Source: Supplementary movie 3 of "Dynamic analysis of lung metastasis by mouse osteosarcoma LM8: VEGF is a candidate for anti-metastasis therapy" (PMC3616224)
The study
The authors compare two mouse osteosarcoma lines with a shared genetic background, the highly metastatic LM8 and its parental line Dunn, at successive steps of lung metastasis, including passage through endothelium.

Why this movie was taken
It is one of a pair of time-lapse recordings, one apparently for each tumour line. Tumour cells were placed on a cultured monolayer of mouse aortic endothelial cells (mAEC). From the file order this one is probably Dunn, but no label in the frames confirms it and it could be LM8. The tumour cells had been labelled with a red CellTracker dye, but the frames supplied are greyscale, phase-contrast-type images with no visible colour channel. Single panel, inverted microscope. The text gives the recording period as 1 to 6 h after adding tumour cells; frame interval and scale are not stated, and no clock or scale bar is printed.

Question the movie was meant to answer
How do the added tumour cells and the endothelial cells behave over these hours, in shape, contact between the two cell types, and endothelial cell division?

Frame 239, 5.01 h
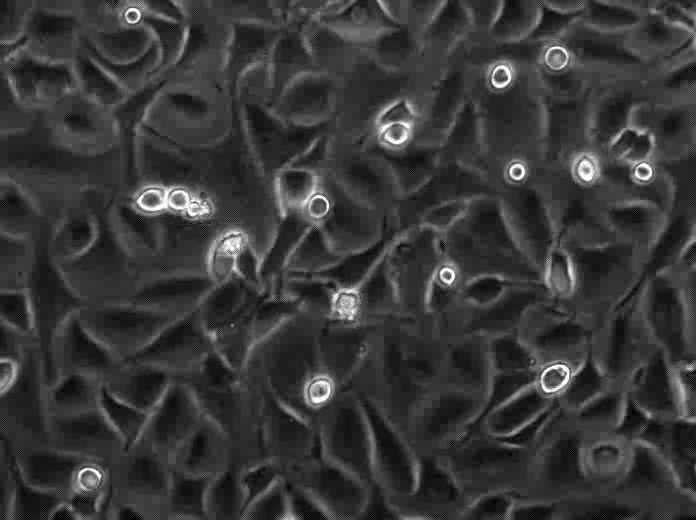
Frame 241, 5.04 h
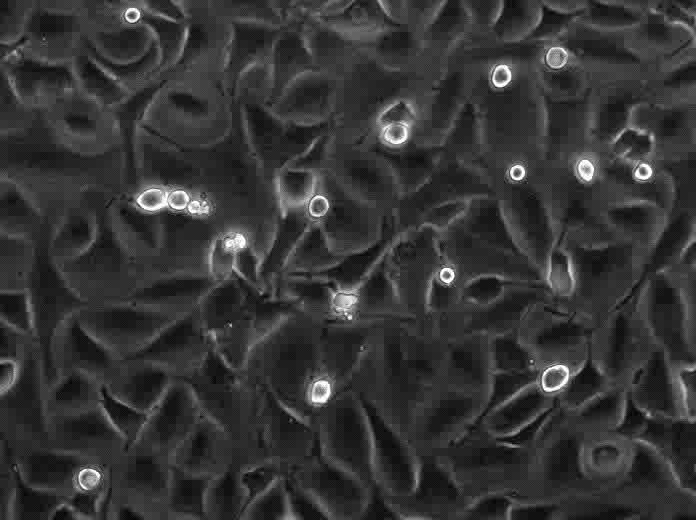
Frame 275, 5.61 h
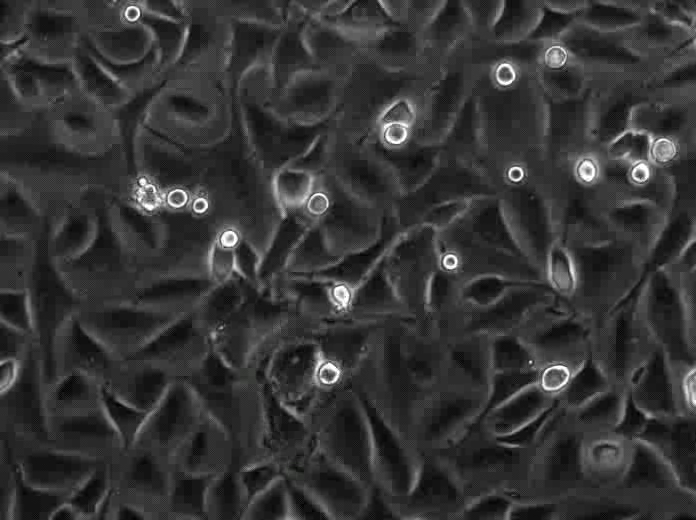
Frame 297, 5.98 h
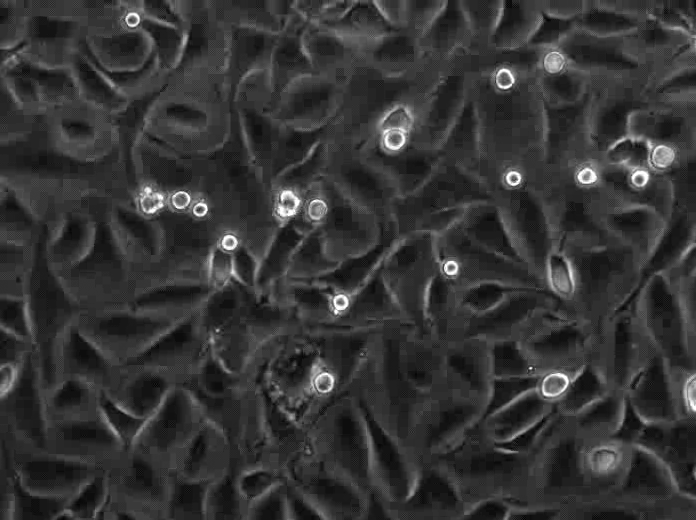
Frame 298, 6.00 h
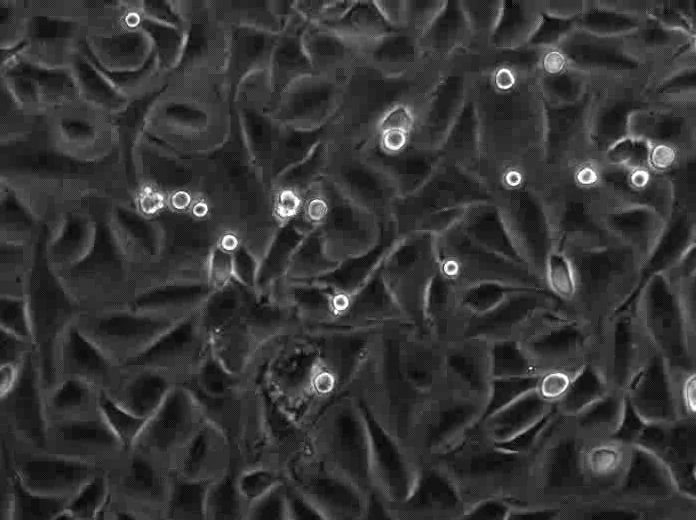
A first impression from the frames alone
Sudden granular breakdown of one endothelial area, starting at the contact with a tumour-like cell. Seen: this area is smooth until about 5.28 h, roughens beside the round cell by 5.43 h, and by 5.56 h has a ragged, granular outline that lasts to the end. The rest of the sheet stays smooth, and the round cell stays tall. Inference: one endothelial cell has retracted, been injured or lysed. The speed (minutes) and the granular texture fit injury or detachment better than a slowly loosening junction. A round cell damaging the endothelium without itself spreading would be a different route from squeezing between cells. This is a single event, so coincidence is possible.

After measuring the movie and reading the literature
One endothelial cell collapses beside a round cell
Late in a film of weakly metastatic bone-tumour cells lying on a vessel-lining cell sheet, one patch of lining, probably one cell, abruptly turned granular and loosened at its edges beside a round cell, but it happened once and a chance position would be that close about four times in ten, so the tumour cell cannot be blamed.

What cannot be settled comes first. There is no death dye, no red channel, no junction label and no endothelium-only film, so neither endothelial death nor its cause can be tested directly. The one test of association that could be run went against the proposed cause: the damaged patch lay 8 pixels from a round cell, and 44% of random patches of its size are that close or closer.

The event itself is real and single: one breakdown, beside one of about 19 round cells, in one of two co-culture films. A flat endothelial patch at lower centre roughens over about ten minutes near 5.4 h and does not recover before the film ends. Its fine texture rises from 2.3-2.8 to 7-8, while the sheet's median stays near 3.7. Earlier values reached 4.1, so the rise is two- to threefold, and the roughest single windows elsewhere are about as rough. Beads and dark gaps appear along the borders, a bright strand stretches from the round cell, and that cell shifts about 14 pixels. The change precedes a compression refresh, registration is stable, and the patch is in the printed Fig. 3c, whose Dunn panel identifies this film.

The claim that it began at the contact is not upheld. By eye the first roughness is beside the round cell, but a region about 75 pixels away changes in the same image pair, and the round cell starts moving one pair earlier. That cell had also lain on or beside the patch for over four hours.

The likeliest biology is one endothelial cell contracting and loosening its borders, probably through injury or early death; this is inference. Reversible contraction remains possible in the 35 minutes seen. All five refractile-cell sites picked for inspection elsewhere in the field also bleb, so general culture stress is the leading rival cause. In the single LM8 film the strongest texture changes are contracting cells or a cell process, not granular collapse, though its peak change is as strong over a smaller area.

The paper prints the patch without marking it and explains barrier opening by VEGF and endothelial division. Its PPTX supplements could not be read. The nearest paper opened shows colon carcinoma cells making contacted liver endothelium retract, bleb and die through FasL, with controls; melanoma co-culture raises endothelial death by 1-3% in eight hours. What is left as new is one uncontrolled example with another cell pair, which is of low interest unless breakdown is shown to be commoner under tumour cells than away from them.

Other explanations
1. Spontaneous or culture-stress death, independent of contact (about 0.5). For: 5 of 5 refractile-cell sites chosen for inspection bleb, at frames 100-298 (chosen by eye, so not a rate, and whether they are tumour or endothelial is unknown); proximity is expected by chance. Against: no other flat endothelial patch broke down.
2. Injury or death signalling from the adjacent cell (about 0.15). For: published in other cell types; early roughness beside the cell. Against: hours of earlier proximity, near-simultaneous onset 75 px away, n=1, 0 of 1 in LM8.
3. Reversible contraction (about 0.25). For: endothelial cells in both films contract with gaps, and follow-up here is short. Against: those become bright and refractile; this stays flat and granular.
4. Debris on an intact cell (about 0.08). Against: several borders change together.
5. Compression artefact (<0.02): onset precedes the refresh and the printed still shows the patch.

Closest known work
Nearest opened: PMC2410264 (read in full). Rat colon carcinoma cells on liver sinusoidal endothelium; after 18 h co-culture, one hour of time-lapse shows contacted endothelial cells shrinking and dying, with retraction and blebbing by SEM, blocked by anti-FasL. Same: endothelial retraction and breakdown beside a tumour cell. Different: controls, death dyes, other cells. What is left as new here: only an unproven single example with Dunn osteosarcoma on mouse aortic endothelium.
PMC5386469 (passages read): B16-F10 co-culture raises dead primary lung endothelial cells by 1-3% at 8 h; flow cytometry, no single events. It cites Strilic et al. 2016 on endothelial necroptosis (not opened).
PMC10605101 (passages read): melanoma cells enter endothelium only through junctions.
PMC8188212, PMC7889896 (abstract openings only): tumour-induced endothelial necroptosis. PMC6497229 (abstract only): gaps arise without transmigrating cells. One search on osteosarcoma cells killing endothelium gave no match.

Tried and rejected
Raw texture in a window reaching the round cell was dominated by its halo; moved and clipped. First LM8 scan used unscaled brightness; repeated normalised and hits inspected. An LM8 cell with a speckled rim was rejected as a repeat: speckled from frame 1. Main-movie hit at x 218, y 306 is a small bright particle; that at x 99, y 69 is an endothelial cell contracting and dividing or recovering. First crops of blebbing cells were misplaced, redone. My earlier centre-distance estimate of chance proximity (23-25% of the field within 41 px) ignored cell size; the patch-edge test gives 44% and replaces it.

